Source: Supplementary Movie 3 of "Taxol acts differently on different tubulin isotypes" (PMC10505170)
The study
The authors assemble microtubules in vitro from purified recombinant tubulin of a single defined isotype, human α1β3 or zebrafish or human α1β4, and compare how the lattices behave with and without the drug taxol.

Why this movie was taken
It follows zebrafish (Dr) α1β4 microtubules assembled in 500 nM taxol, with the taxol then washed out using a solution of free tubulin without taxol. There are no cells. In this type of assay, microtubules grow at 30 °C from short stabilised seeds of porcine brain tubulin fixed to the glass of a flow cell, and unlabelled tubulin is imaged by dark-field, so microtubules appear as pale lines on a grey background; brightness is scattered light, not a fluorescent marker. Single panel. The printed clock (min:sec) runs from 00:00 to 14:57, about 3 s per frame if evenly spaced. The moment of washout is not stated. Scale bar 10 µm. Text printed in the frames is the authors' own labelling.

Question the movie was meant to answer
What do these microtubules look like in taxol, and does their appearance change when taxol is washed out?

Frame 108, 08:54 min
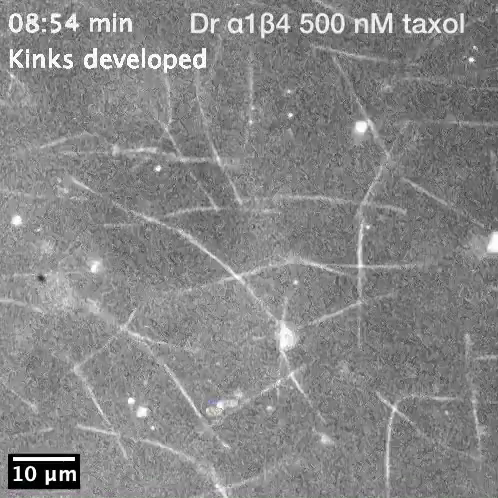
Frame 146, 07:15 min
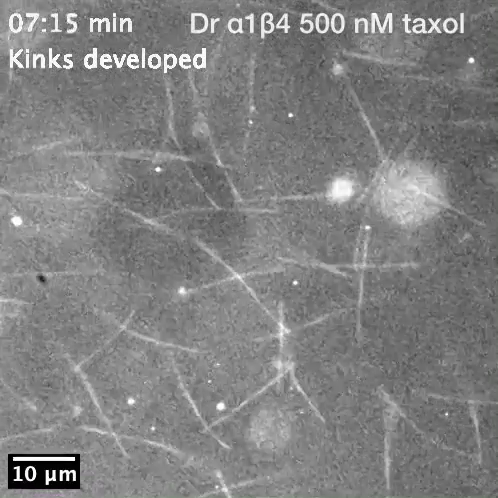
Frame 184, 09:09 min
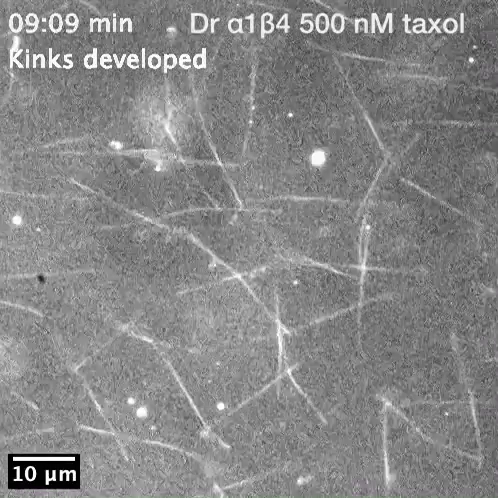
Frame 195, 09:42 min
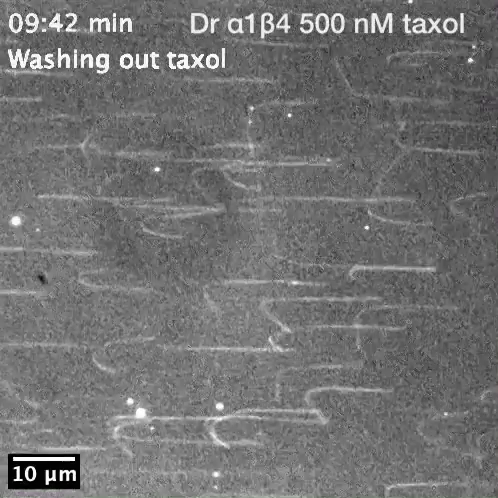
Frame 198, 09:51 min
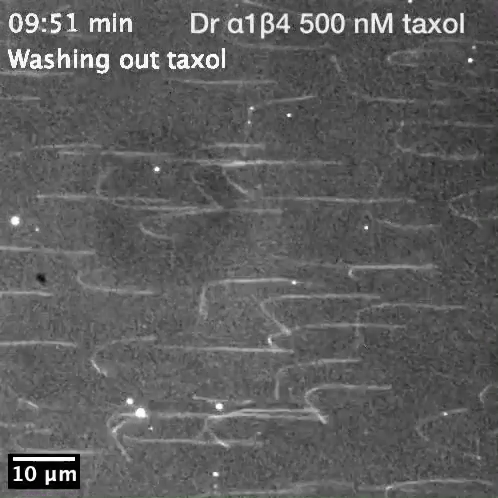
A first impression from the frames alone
One traceable α1β4 microtubule bends in taxol and is straight after washout. Seen: it is straight to within about 2° at 05:06, curves by about 14–17° over about 20 µm between 07:15 and 09:33, and is within about 4° of straight from 10:51 to the end. Established: thermal bending of a normal millimetre-stiff lattice over that length should be only about 6°. Inference: the lattice gained curvature in bound taxol and lost it when taxol left. It is the best single-polymer evidence here for drug-dependent, reversible deformation. Flow arrived with the washout and could have broken a contact instead.

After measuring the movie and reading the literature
One bent taxol microtubule straightens after drug washout
One swaying microtubule that leaned to the same side in taxol became nearly straight about a minute after the drug was washed away, but of ten microtubules traced only three straightened while four became more bent, so the movie alone cannot credit the change to loss of the drug.

The missing test comes first: no movie washes with buffer that still contains 500 nM taxol, and none adds taxol back. And the population does not simply straighten: of ten filaments I traced across the washout, three became straighter, four more bent and three hardly changed. What follows is about one filament.

Its net change is real. In taxol it turns about 11° over 20 µm; late after washout about 2°. Fitted in every usable frame, its bend over 13 µm averages 6.0° in taxol (141 frames, 95% block interval 4.8-7.5°) and 1.3° from frame 231 (70 frames, 0.5-2.2°).

The described history is not right. Around 05:06 successive fits are 19, -3.5, 3.5 and 7°, so the straight frame is one swing of a waving end. The filament was already bent near frame 60, before its short neighbour had grown into view. The swings are what a millimetre-stiff polymer should show; the lasting lean to one side is not. In taxol 77% of frames bend one way and 4% the other. That argues for a built-in bend and against neighbour contact as its origin.

Flow pulled the filament nearly straight. The bend then came back, to about 6-7° by this fit, and faded over roughly the next half minute. Return followed by fading suits a lattice losing a drug-dependent bend better than flow snapping a contact. Yet the filament then lay across a neighbour, a bead and another filament, had grown, and was in sharper focus. Taxol loss is an inference I put at about 0.4.

The neighbours are the warning. Three filaments that turned only 2-8° in taxol came out of the wash bent by 21 to 56° and stayed so in taxol-free solution. Flow with pinning can evidently set shapes in this chamber. Without washout, the one clearly bent α1β4 filament of five kept its bend for 24 minutes, in line with the authors, but other traces wandered and some α1β3 filaments turned 8-10°.

The paper already states that kinks relax on washout, in its text and Fig. 3, and reports that 100 nM taxol without tubulin also relaxes them. A reviewer asked for quantification and the authors called it unfeasible in waving filaments. What remains here is one quantified trace and a ten-filament count that tempers the general statement; it is not a new finding. The flow-left bends most likely reflect pinning or entanglement, which was not tested.

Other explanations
1. Mechanical resetting by flow, with changed adhesion or entanglement: about 0.35. For: 4 of 10 filaments became more bent, three of them going from 2-8° to 21-56° and staying so to the end in taxol-free solution. Against: the target resumed its old bend for tens of seconds before relaxing.
2. Projection, focus or height change, or slow settling on glass or across crossing filaments: about 0.2. For: distal part sharper after washout. Against: its late free end still moves (2.7 px at x=235).
3. Thermal bending only: under 0.05 for the offset. The 5.5° scatter is about what a 1 mm persistence length gives over 13 µm (6.5°, standard formula), but the block interval of the mean, 4.8-7.5°, excludes zero.
4. Short neighbour created the bend: under 0.05, since the bend came first; it may have held the bend in frames 208-225.
5. Spliced frames or a biased fit: not the cause; frames 94 and 108 excluded and the search range made symmetric.

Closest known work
Nearest: PMC10505170 (opened, the source): same movie, same conclusion. What is left beyond it is only a trace of one filament (mean, scatter, timing) and a ten-filament count that does not show general straightening.
PMC10049219 (opened, passages): taxanes expand the lattice, also when added to preformed microtubules, without influencing protofilament straightness; diffraction, not filament bending or washout.
PMC8713758 (opened, passages): stabilising agents cause lattice defects that promote catastrophes; the passages found did not describe filament kinks or reversal.
PMC7280784, PMC6053307 (abstracts only): lattice damage and repair; softening of strongly bent microtubules. Relevant to the flow rival.

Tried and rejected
Unconstrained tracing jumped to a crossing filament before washout and was discarded. The corridor trace worked but was weak distally before washout, so a curvature fit was added; its asymmetric range was then replaced by a symmetric one over all frames, which kept the offset but cut the one-sided fraction from 90 to 77% and raised the late mean from 0.7 to 1.3°. The turning-angle method detects visible 34-56° bends, so it can see bends. A general fall in fluctuations after washout was tested and not claimed: low pre-washout signal, mixed results. Ten-filament results (pre to end): straighter 11 to 2° (target), 8 to 2°, 16 to 4°; more bent -8 to 34°, 2 to -21°, 8 to 56°, 15 to 23°; little change 6 to 7°, 7 to -7° (sign reversed), 0 to 3°. They were chosen by eye, not at random, and growth shifts some ends.

